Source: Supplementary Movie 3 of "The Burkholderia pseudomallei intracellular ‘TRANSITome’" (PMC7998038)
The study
The authors profile gene expression in single Burkholderia pseudomallei bacteria at different stages of infecting host cells, then delete genes of unknown function and test the mutants in cell lines and mice.

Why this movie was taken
It is the wild-type reference for matching movies of two deletion mutants. Live RAW264.7 mouse macrophages, with wild-type bacteria in the medium, are filmed by bright-field time-lapse microscopy; there is no fluorescent marker. The same video is shown twice side by side: left untraced, right with individual bacteria traced in ImageJ. The coloured dots and lines on the right (for example blue or red) are these added tracks, not a stain. Scale bar 20 µm. No clock is printed. The general live-imaging method gives one frame per 5 min for 24 h, but the interval for this 400-frame movie is not stated and may differ.

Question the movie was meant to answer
How do individual wild-type bacteria move around the host cells, and what do they do when they meet one?

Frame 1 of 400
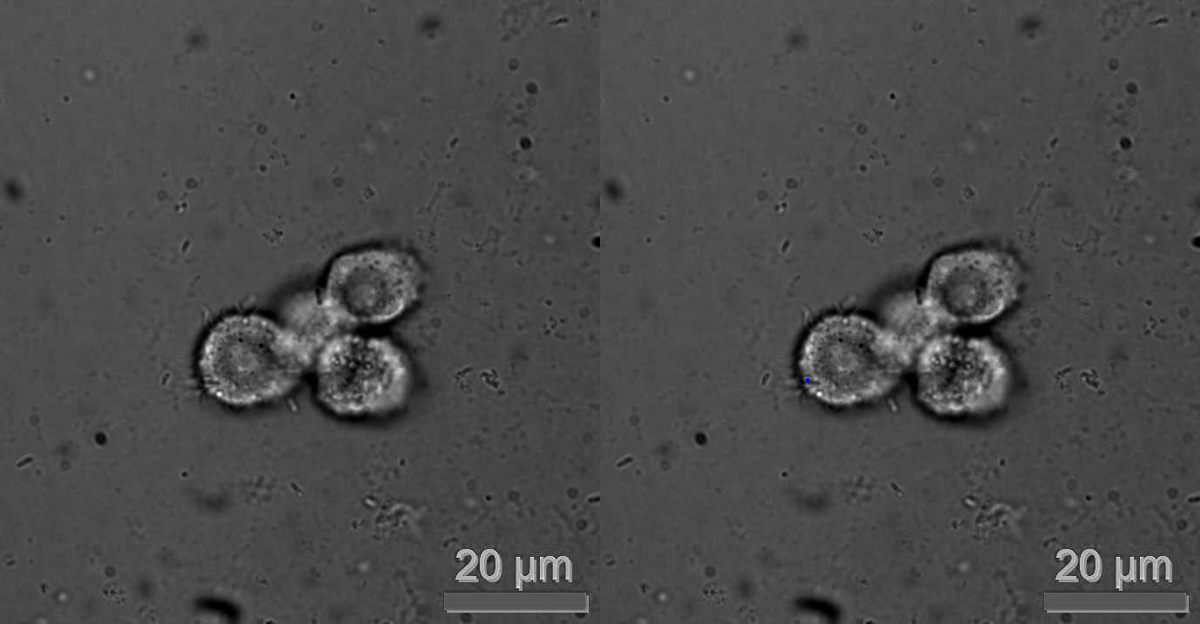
The system is a predator that can become a host. RAW264.7 macrophages catch bacteria on surface receptors and pull them into phagosomes by remodelling actin. *Burkholderia pseudomallei*, a flagellated rod, can exploit that uptake. From other work, it breaks out of the phagosome using its Bsa type III secretion system, propels itself through the cytosol on BimA-driven actin tails, and fuses neighbouring host cells through a type VI secretion system. This movie probes the step before all that: whether a wild-type bacterium swims past, touches and leaves, stays attached or enters. It sets the baseline for the two mutants.

At the start, four macrophages sit in a tight cluster, one of them out of focus. Each of the three sharp cells is rounded, about 13–15 µm across, with an intact margin and granular cytoplasm, so they look loosely spread but not lysed. Rods about 2 µm long lie scattered around them, singly and in small clumps. The projections along the leftmost cell's edge are mostly thinner and fainter than these rods, so they are probably filopodia, with perhaps a few attached bacteria among them. The first tracked bacterium is marked at that cell's outer margin, where a dark, rod-sized bar lies just inside the edge, so contact has probably begun. One frame cannot show motility, and without a marker, rods lying on the cell cannot be told from internalised bacteria.

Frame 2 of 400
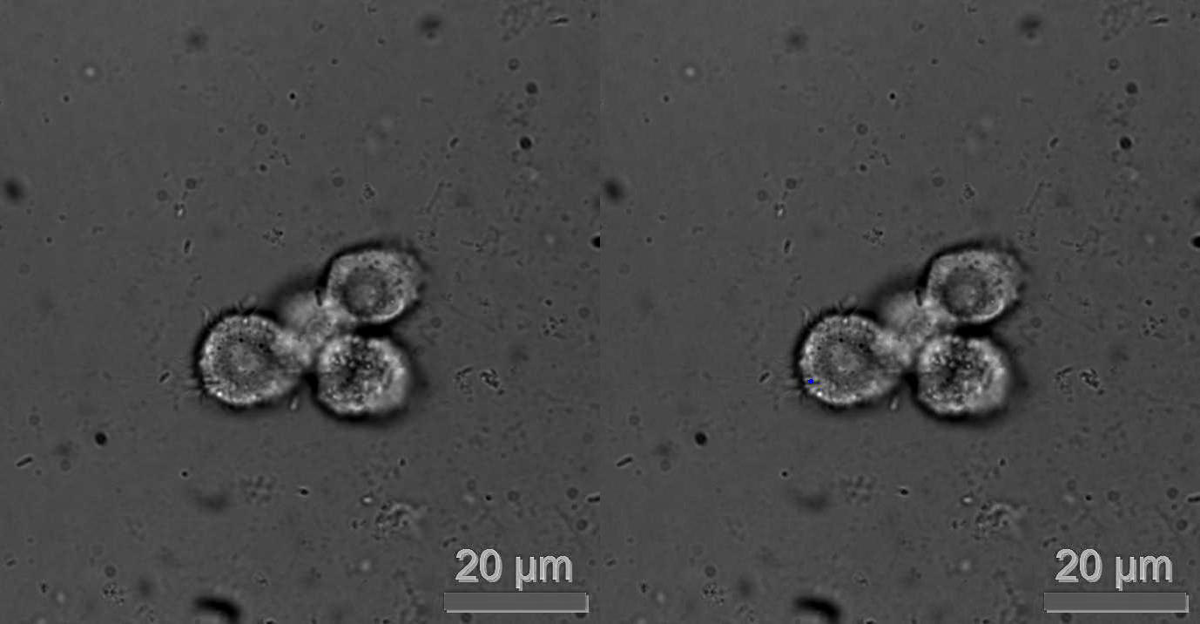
Loose bacteria jiggle and pivot while the macrophages stay essentially still. The rod just outside the leftmost cell, the one farther out above it and the one beside that cell's lower edge each change tilt with almost no shift of their centres. This fits Brownian rotation or a rod loosely held at one point on the glass or cell. Flagellar swimming would normally carry a free rod several body lengths within a second, so none of these three shows a clear run, although one step cannot rule out slow or intermittent swimming.

The tracked point shifts about half a micrometre along the leftmost cell's edge region, too little to distinguish wobble from entry. The fine projections there keep their places, as attached rods or filopodia would.

Granules and margins of the macrophages match almost exactly. Living macrophages would normally rearrange over five minutes, so the frame interval is probably seconds or less, and this movie probably reports on contact and motility rather than the later infection cycle.

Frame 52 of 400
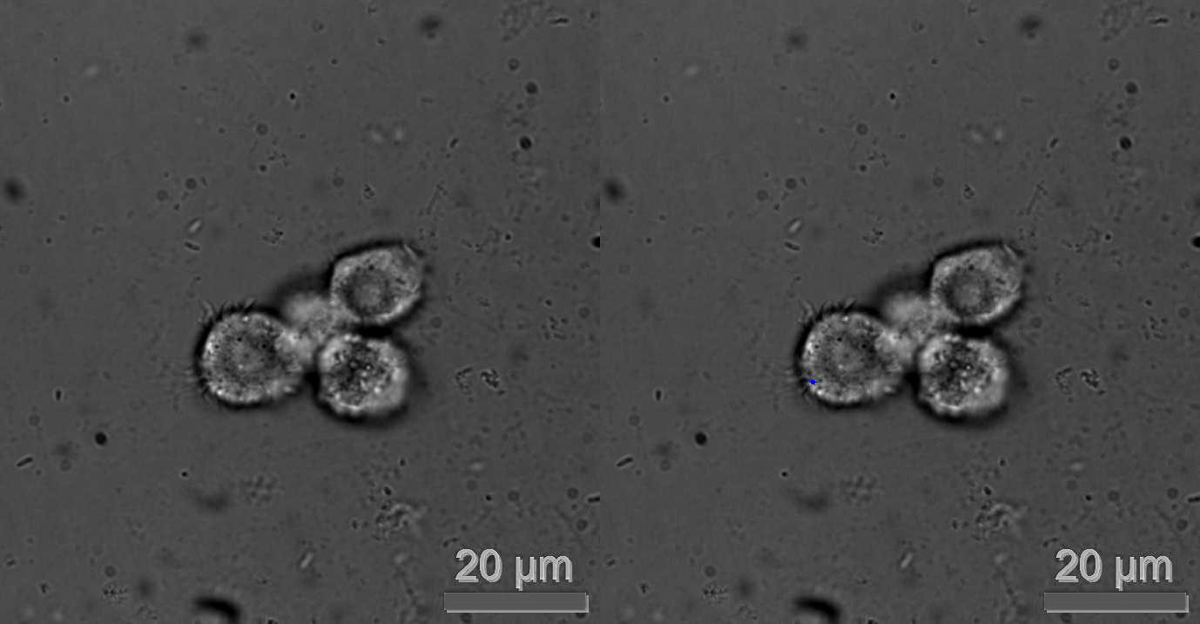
The leftmost macrophage holds rods at its surface while others come and go around it. The tracked bacterium stays within about 1 µm just inside that cell's margin across 50 frames. This confined jitter fits a bacterium tethered to the membrane or already in a tight phagosome, and bright-field cannot separate the two.

A second, untraced rod is held at the same cell's lower edge. It swings repeatedly between side-on and end-on views while staying there, and by frames 47–52 it lies pressed along the margin, as a bacterium attached near one pole would. A rod in the notch beside the upper macrophage does the opposite: it pivots, backs out by about frames 12–18 and tumbles away out of focus, so that contact ends without uptake.

The leftmost cell's upper edge carries a denser fringe by about frame 27, which persists to frame 52. Most of these spikes are thinner and fainter than free rods, so the cell is probably extending filopodia, though at least one thicker projection could be a bacterium. A curved projection also appears at the upper macrophage's outer corner and stays. That cell becomes slightly more angular, consistent with slow cortical remodelling, but no phagocytic cup is visible.

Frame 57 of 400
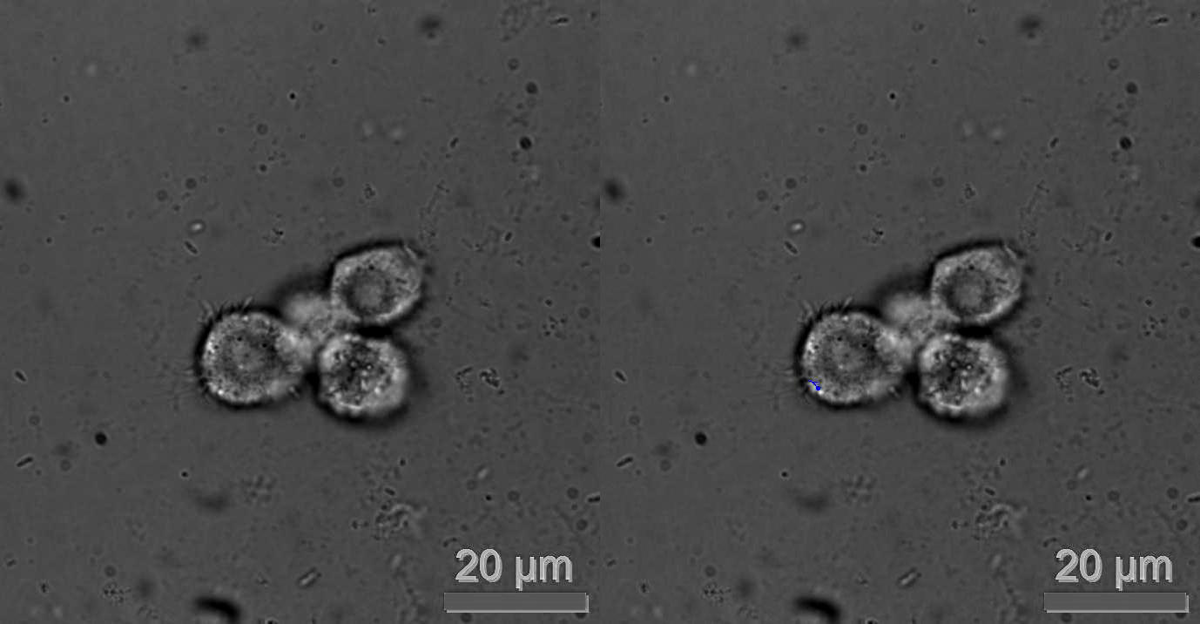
The first bacterium's marker jumps about 1.3 µm, roughly half a body length, between frames 55 and 56 and then holds, staying with the leftmost macrophage. It moves mainly along the inside of the margin and hardly toward the nucleus. The dark bodies beneath it in the untraced view do not move with it, so the step probably reflects the tracker choosing a different point rather than the bacterium changing place. Deeper entry and actin-tail propulsion therefore gain no support, although a small pivot on a surface tether remains possible.

Free rods behave differently. One left of the cluster travels about 5 µm away from the cells, while another below them tumbles and drifts only about 2 µm in a different direction. Shared flow explains this poorly; slow swimming or diffusion remain possible. At the leftmost cell's lower edge, the held rod keeps pivoting, from flat against the margin toward pointing outward. The macrophages and their fringe barely change, so host remodelling still lags behind bacterial movement.

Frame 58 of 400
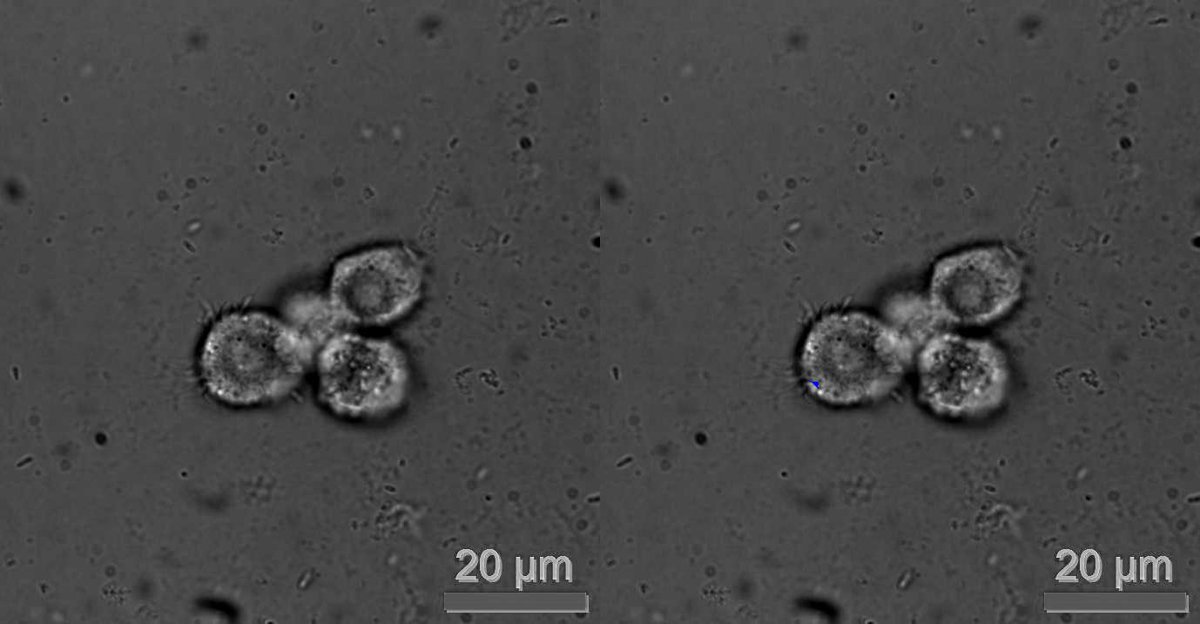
The first bacterium's marker slips back about 0.8 µm, more than half of its recent step, and stays just inside the leftmost macrophage's margin. The cell's dark bodies beneath it again stay put, so the out-and-back movement is probably mostly tracking error, or at most a rod rocking on a surface tether. Either fits confined attachment better than directed entry or actin-tail propulsion, which should carry the bacterium onward.

The rod held at the leftmost cell's lower edge swings to point outward while its base stays at the margin, as a bacterium pivoting on one attached pole would. The rod below the cluster changes tilt with almost no displacement, as expected for Brownian rotation or loose attachment at one point. The bacterial clump beside the lower macrophage keeps its arrangement, so its members are probably stuck to the glass or to each other. No macrophage visibly extends a cup. Contact is being held, but internalisation is still not shown.

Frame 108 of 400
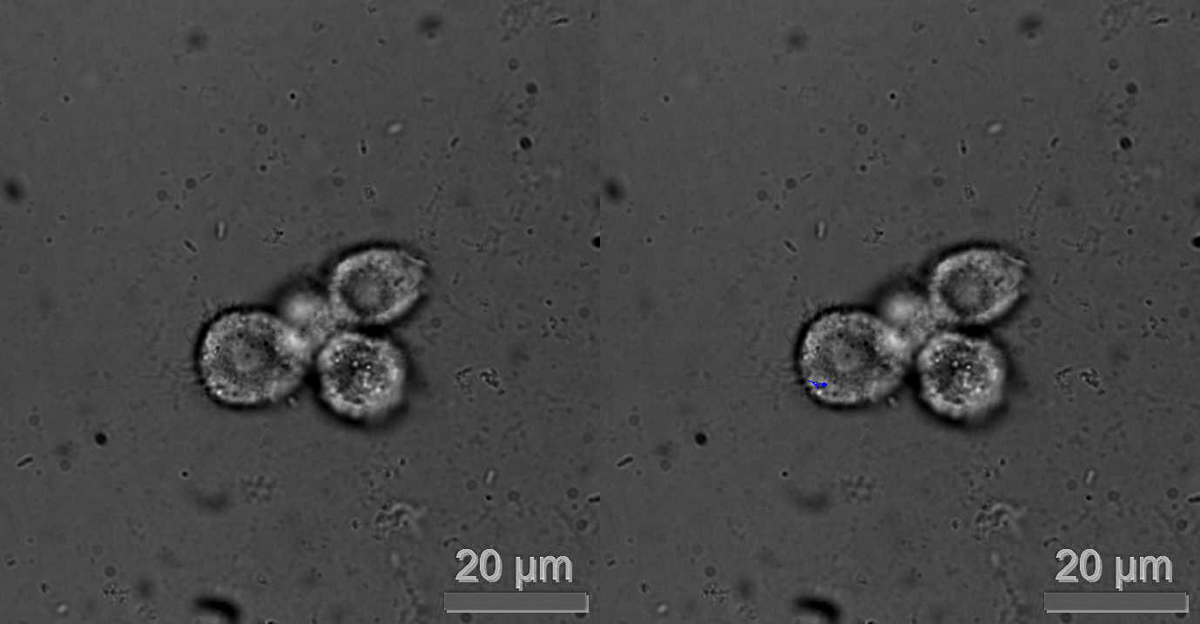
The macrophages now show slow surface remodelling while the tracked bacterium remains confined. Its marker has moved about 2.5 µm in all along and just inside the leftmost cell's margin, with only slight inward progress. From about frame 98 a dark rod becomes clear beside the marker, lying lengthwise near the margin. A bacterium turning from end-on to flat would appear this way, so it is probably still held there; whether it lies on, under or inside the cell remains open.

The fringe on this cell's upper edge becomes shorter and sparser, mostly by frames 100–108. Filopodia are probably retracting; a focus shift or the loss of a few attached rods could contribute.

At the same cell's lower edge, facing the lower macrophage, the held rod keeps swinging: it points outward near frame 80, stands end-on at 88, lies along the margin at 96 and tilts out again by 108. Its attachment allows rotation but little travel. The upper macrophage draws out toward its outer corner, where a curved projection persists, perhaps a ruffle or an attached rod. Above the leftmost cell, a free rod tilts and drifts only about 4 µm, too slow for sustained swimming if frames are seconds apart.

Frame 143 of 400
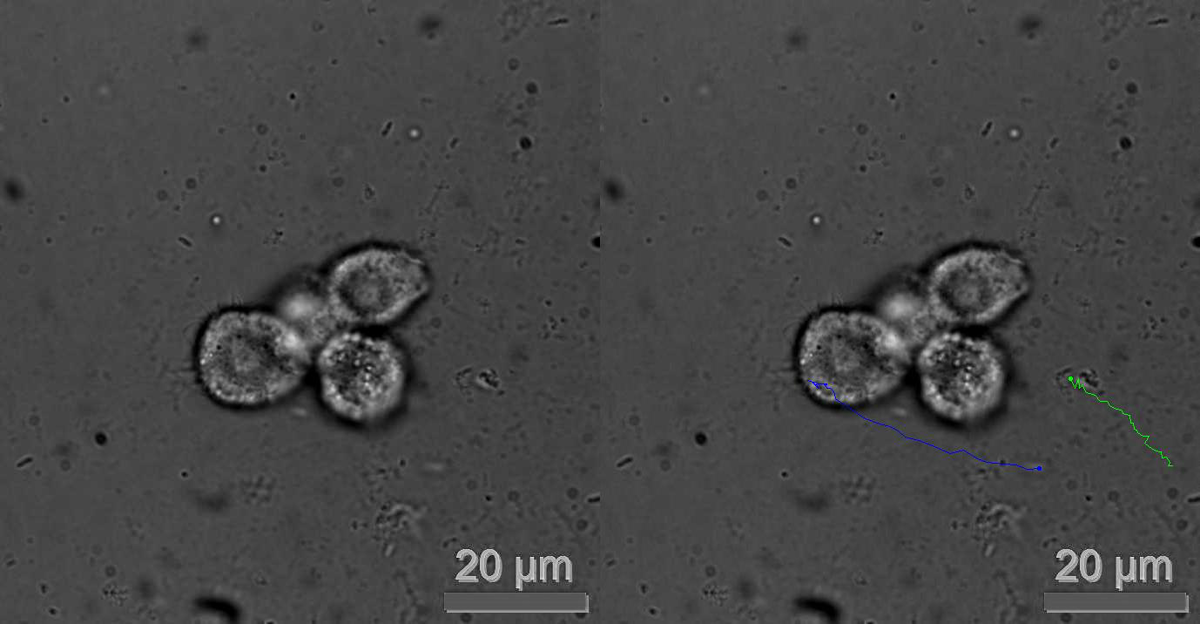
The tracked bacterium lets go of the leftmost macrophage and leaves. From about frame 116 it is seen as a dark rod lying just inside the margin. At frame 127 it shifts toward the edge, by 128 it is gone from the cell's outline, and at 129 a rod stands side-on just outside. It then travels past the outer edge of the lower macrophage and away from the cluster, about 32 µm since frame 125, on a nearly straight path of about 2 µm per frame. Diffusion would not hold one direction so long, so this is probably flagellar swimming. This continuity makes a switch to a passing rod unlikely. My earlier phagosome reading now looks wrong: reversible attachment on or under the cell explains the confinement better.

A second bacterium, tracked from about frame 114, moves roughly 18 µm toward the cluster, opposite to the first, which argues against one uniform flow. Its path is slower and more jagged, and on reaching the bacterial clump on the glass it zigzags in place, perhaps caught there or hindered.

The rod long held at the leftmost cell's lower edge also comes loose, drifting about 2 µm off and out of focus from frame 128. The macrophages barely change shape and extend no visible cup, so these attachments ended without visible uptake.

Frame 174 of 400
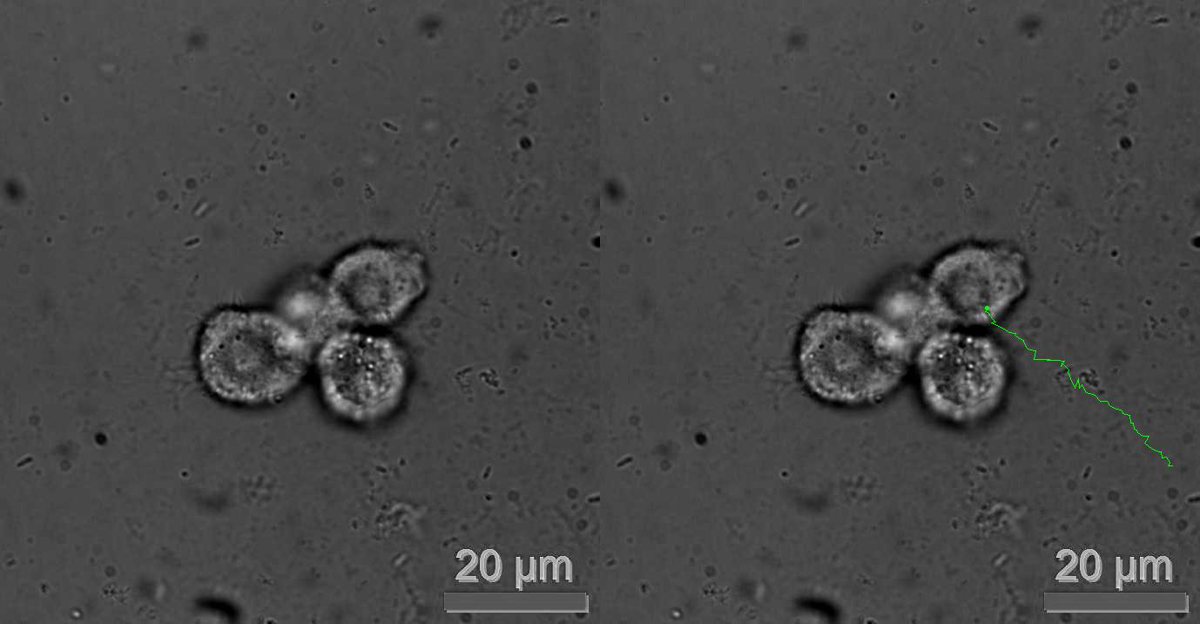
The second tracked bacterium reaches the upper macrophage after a directed, though jagged, approach. It is not trapped by the clump on the glass, as I had suggested: it leaves, covers about 15 µm in 31 frames, and meets the macrophage's lower edge, near the gap with the lower cell, by about frame 169. Its whole path is now roughly 33 µm in one direction, too persistent for diffusion in steps of about half a micrometre, so it is probably swimming with frequent reorientation. Rods near the leftmost cell mostly tumble in place, which argues against bulk flow. Attraction to the host is possible, but one path cannot show chemotaxis.

After contact it advances only about 1 µm by frame 174, as a bacterium held or obstructed at the surface would. The trace lies slightly inside the margin, but the rod could be above or below the cell. No macrophage extends a visible cup.

Another rod pivots and drifts about 3–4 µm to the leftmost cell's lower edge, a slower encounter.

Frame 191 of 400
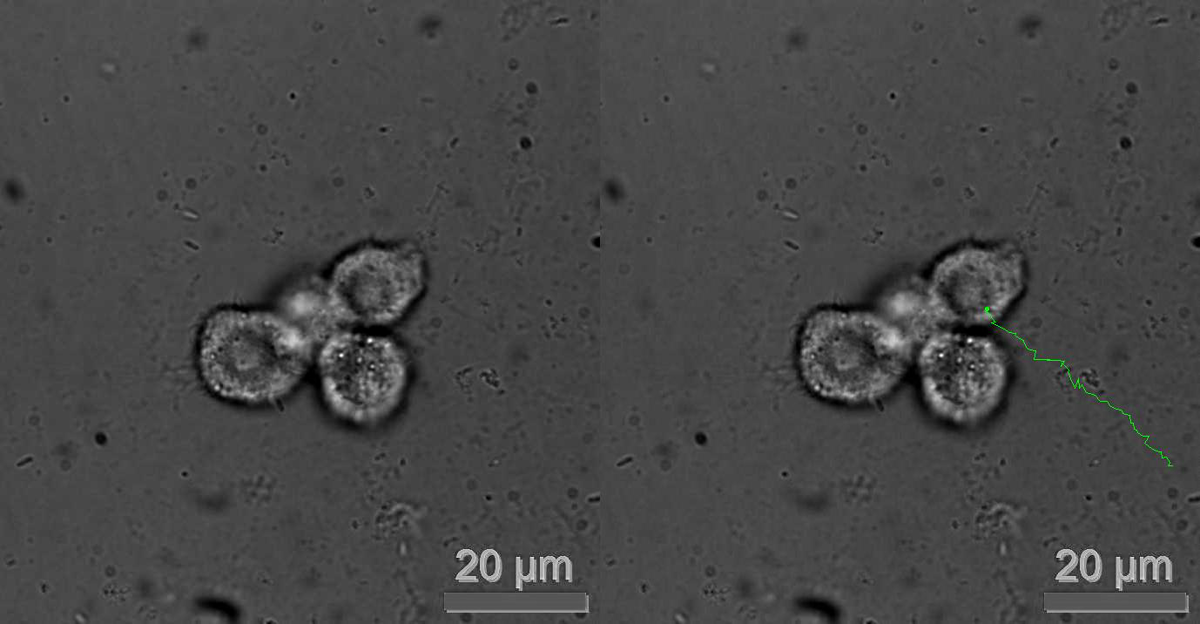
The second tracked bacterium has switched from travel to arrest at the upper macrophage. From frame 174 to 191 its marker only jitters by a fraction of a micrometre near the lower margin, after an approach averaging about half a micrometre per frame. A dark rod lies across the margin at the marker and swings through a range of angles while its inner end hardly moves. A bacterium tethered near one pole would do this, and the freedom to swing makes a tight phagosome less likely, though trapping in the narrow gap below the cell would also stop it. No cup forms, and the rod could lie above or below the cell. The first bacterium was held far longer and still left, so this arrest alone does not show entry.

At the leftmost cell's lower edge, the recently arrived rod stays mostly dot-like, then projects outward side-on by frame 191, as a bacterium pivoting on one attached pole would. Rods above the cluster also swing between side-on and end-on views with little net travel, which fits Brownian tumbling and again argues against strong flow. The macrophages barely change.

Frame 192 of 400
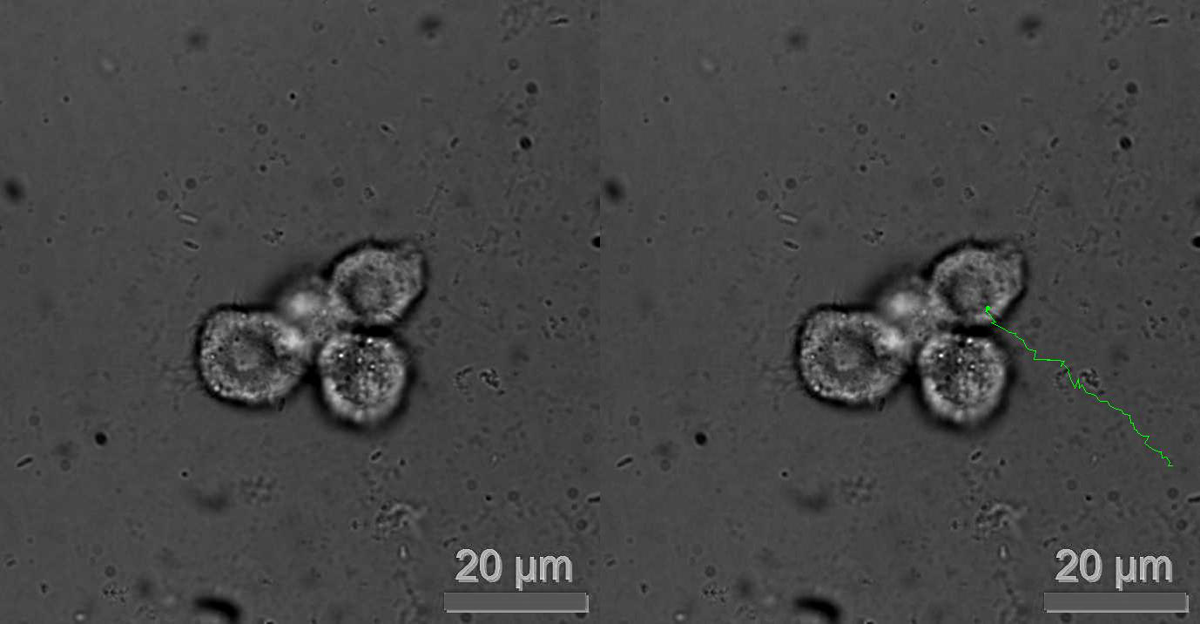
The second tracked bacterium stays arrested at the upper macrophage, with its position changing by no more than about 0.3 µm and no further inward progress. Its dark rod still lies across the lower margin. That extends the hold by one frame but does not separate adhesion from trapping between the cells or early uptake, and the macrophage's margin shows no cup.

The rod at the leftmost macrophage's lower edge swings from one side to the other while still pointing outward, and its contact point hardly moves. This supports the one-pole attachment I proposed, and the adjoining membrane does not rise around it.

Of the free rods above the leftmost cell, one shifts about half a micrometre with little rotation and its neighbour stays put, as expected for thermal jostling without strong flow. The macrophages are otherwise unchanged, so host remodelling remains slower than this frame interval.

